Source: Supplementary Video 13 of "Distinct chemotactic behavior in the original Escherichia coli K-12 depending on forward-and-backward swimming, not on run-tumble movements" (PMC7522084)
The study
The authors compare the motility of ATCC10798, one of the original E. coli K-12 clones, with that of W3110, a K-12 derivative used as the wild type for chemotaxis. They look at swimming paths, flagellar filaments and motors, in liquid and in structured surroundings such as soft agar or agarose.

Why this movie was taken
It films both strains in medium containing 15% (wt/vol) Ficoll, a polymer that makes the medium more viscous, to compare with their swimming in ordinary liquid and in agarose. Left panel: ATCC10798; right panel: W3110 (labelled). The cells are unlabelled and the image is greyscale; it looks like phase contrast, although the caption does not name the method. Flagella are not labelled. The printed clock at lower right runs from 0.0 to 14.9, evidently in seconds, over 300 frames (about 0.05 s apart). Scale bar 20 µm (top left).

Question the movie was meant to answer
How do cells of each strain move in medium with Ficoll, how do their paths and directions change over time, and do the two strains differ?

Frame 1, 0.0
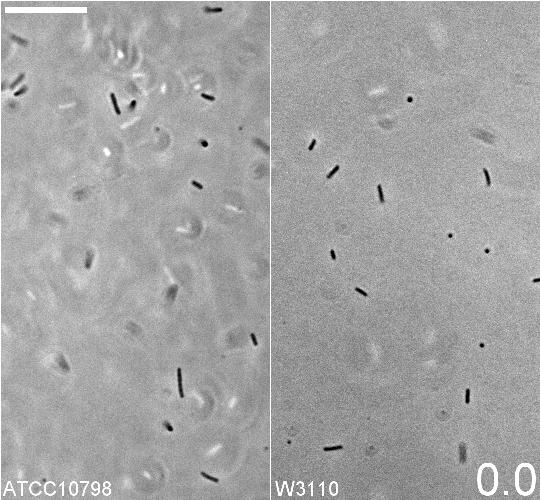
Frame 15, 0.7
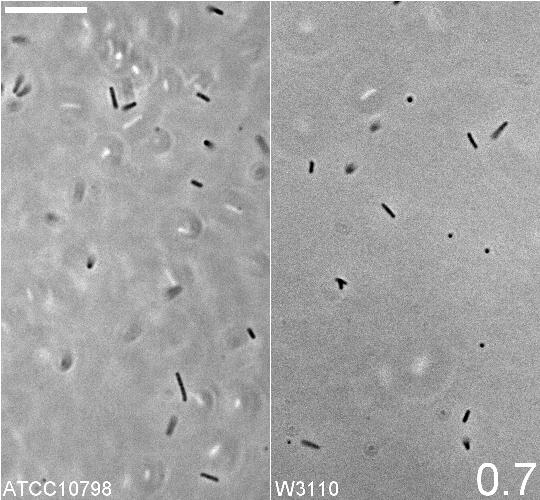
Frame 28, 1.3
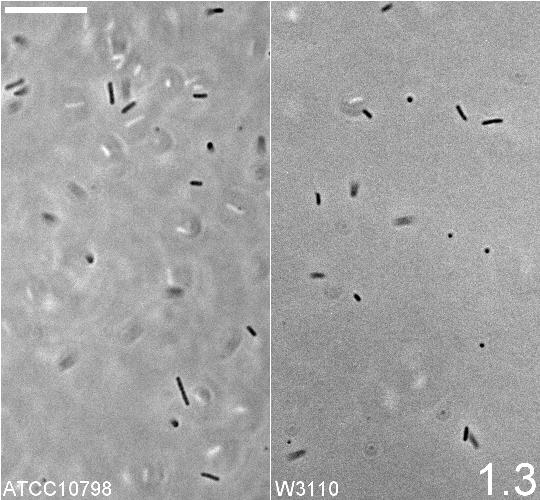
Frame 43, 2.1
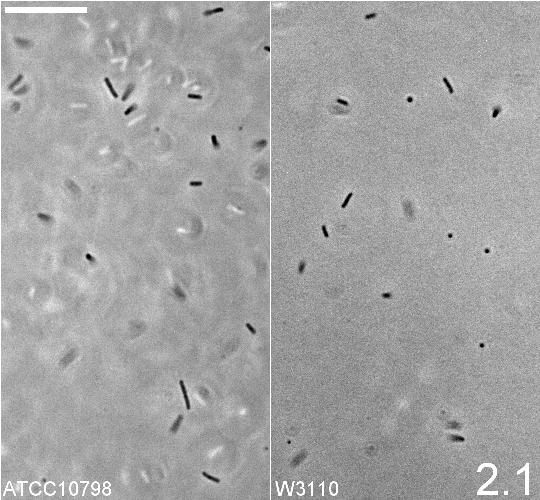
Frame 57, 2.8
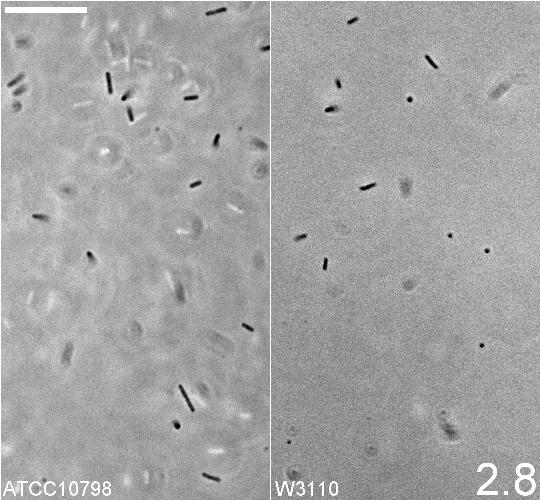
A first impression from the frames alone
Nearly all smooth in-plane curves bend the same way (counterclockwise on screen) in both strains. When individual paths are joined across the notes' short intervals, most curves share one handedness. By eye, one W3110 rod turns from downward to rightward (about 100 degrees over 7 s). The fast lower rod turns from rightward to up-leftward (about 105 degrees in 3.4 s). Other W3110 rods bend about 40-120 degrees the same way. In ATCC10798 one slow glider makes a U-shaped arc, left to down to down-right, and the upper glider and dividing cell bend more gently in the same sense. Intrinsic random turning should give both signs. Established knowledge: close to a solid wall, the counter-rotating body and bundle make E. coli swim in circles of one handedness. Inference: many of the trackable cells swim within a few micrometres of one surface, so the 'curved runs' and 'gently curving glides' are partly wall effects rather than steering or partial tumbles. It would also mean slow ATCC10798 gliders keep normal bundle handedness. There are exceptions: one upper W3110 rod bends about 40 degrees clockwise before it reverses, and some tipped or blurred ATCC10798 cells turn clockwise.

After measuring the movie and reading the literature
Sharply focused W3110 swimmers mostly curve one way
In thickened medium, sharply focused E. coli of the reference strain W3110 curved counterclockwise on screen in 19 of 20 clearly bent runs, against 8 of 19 for blurred cells, as known steering by a nearby glass wall would predict, although the wall itself was not seen and too few cells of the other strain travelled to tell.

The test that would prove a wall effect, filming at known depths and at both walls, cannot be run on these movies, so the cause below is inferred.

Swimming E. coli near glass is turned steadily one way because body and flagella rotate in opposite directions and both drag on the wall. The first reader suspected this behind curved paths in 15% Ficoll. I tracked the cells and measured the sign of bending.

In W3110 the observation holds for sharply focused smooth runs: counterclockwise on screen in 24 of 29 segments, 19 of 20 after a sharpness cut, 20 of 22 and 16 of 18 in settings tests. It is not independent of method: heavier smoothing and a loose turning cut give 12 of 17, not significant. The named rods turn as described (+110 degrees, and +108 in 3.5 s). The largest exception tips end-on and leaves focus.

In ATCC10798 it is not established: two gliders fit (+140, +46), but the dividing cell and others bend slightly clockwise, 2 of 5.

Focus points to a wall. Blurred W3110 cells are counterclockwise in 8 of 19 runs. In Video 8, ordinary liquid, cells trace full circles: sharp pYS10 49 of 50 and SHU102 23 of 29, against 12 of 17 and 16 of 29 when bright and out of focus. Curly-filament pSHU61 does not follow this: 6 of 7 out-of-focus runs keep the sense. Elsewhere support is weak: W3110 in Video 1, 5 of 6; in agarose, 17 of 25; neither significant. Motionless sharp dots suggest the focal plane is near glass, but could be dust.

The reader's extra inference, that slow ATCC10798 cells keep normal bundle handedness, does not follow. The paper finds right-handed filaments in that strain, and pSHU61 with curly filaments circles in the same sense as pYS10, 19 of 20. Possibly turning follows motor direction, since the paper counted 96 backward and 14 forward swims. That is untested, and all seven curved ATCC10798 runs in Video 1 are clockwise. Reading motor direction across reversals failed: sign kept in 8 of 17.

The paper does not discuss curvature, though Figs 1b and 4f plot circles. Chiral swimming at walls is well established. The use here is a caution: some path bending in the W3110 panel is probably set by the glass and should not be read as steering or a strain difference.

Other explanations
1. Random turning, signs by chance: about 3% for W3110. Against: 19/20, tracks 17/19. For: 12/17, p=0.19 under loose settings. Still fully open for ATCC10798 here.
2. Flow, drift or rotation of the field: about 1%. Against: dots are stationary, blurred cells unbiased, cells travel in many directions.
3. Tracking or selection artefact: about 6%. Against: the same code gives 49/50 on plainly visible circles and no bias on blurred W3110. For: sharpness cut set after a first pass, result depends on segmentation, blurred cells are harder to track and may move in depth.
4. Intrinsic chirality of cells away from walls: about 5%. Against: blurred W3110 8/19. For: bright pSHU61 still 6/7 CCW; depth of blurred cells is unknown.
5. Slip-type wall that reverses the sense (PMC4438609): cannot be excluded because the viewing side is unknown; a variant of the wall explanation, not an alternative.

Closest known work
PMC13078776 (opened), nearest: E. coli circles clockwise seen from above a solid surface, citing DiLuzio 2005 and Lauga 2006; radius about 10 µm. Same effect; here in Ficoll with larger median radius (22-30 µm), which is only a new condition.
PMC4438609 (opened): simulations; CW at no-slip and CCW at perfect-slip walls from counter-rotation of body and bundle. Same mechanism; no curly filaments in the passages read.
PMC7326100 (opened): E. coli reversal without motor switching; mentions CW circling near a surface.
PMC7522084 (source, opened): plots circles, does not discuss handedness.
Search hits not opened: PMC4640873, PMC6356978. What is left: the shared circling sense of curly- and normal-filament E. coli; no hit in checks, but the search covers titles and abstracts only.

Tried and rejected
Yaw of the body axis before and after reversals as a motor-direction readout: sign kept in 3/6 (W3110), 4/7 (SHU102), 1/4 (pSHU61), 8/17 in all; too noisy, probably body wobble. Path curvature across direction changes in W3110: mixed signs, only one clean 180-degree reversal, sign kept there. ATCC10798 with slow-cell settings: 2/5 CCW. ATCC10798 in agarose gave no travelling segments. Out-of-focus ATCC10798 in Video 13 could not be tested (one segment). Comparison of curvature between known wall heights: not possible.

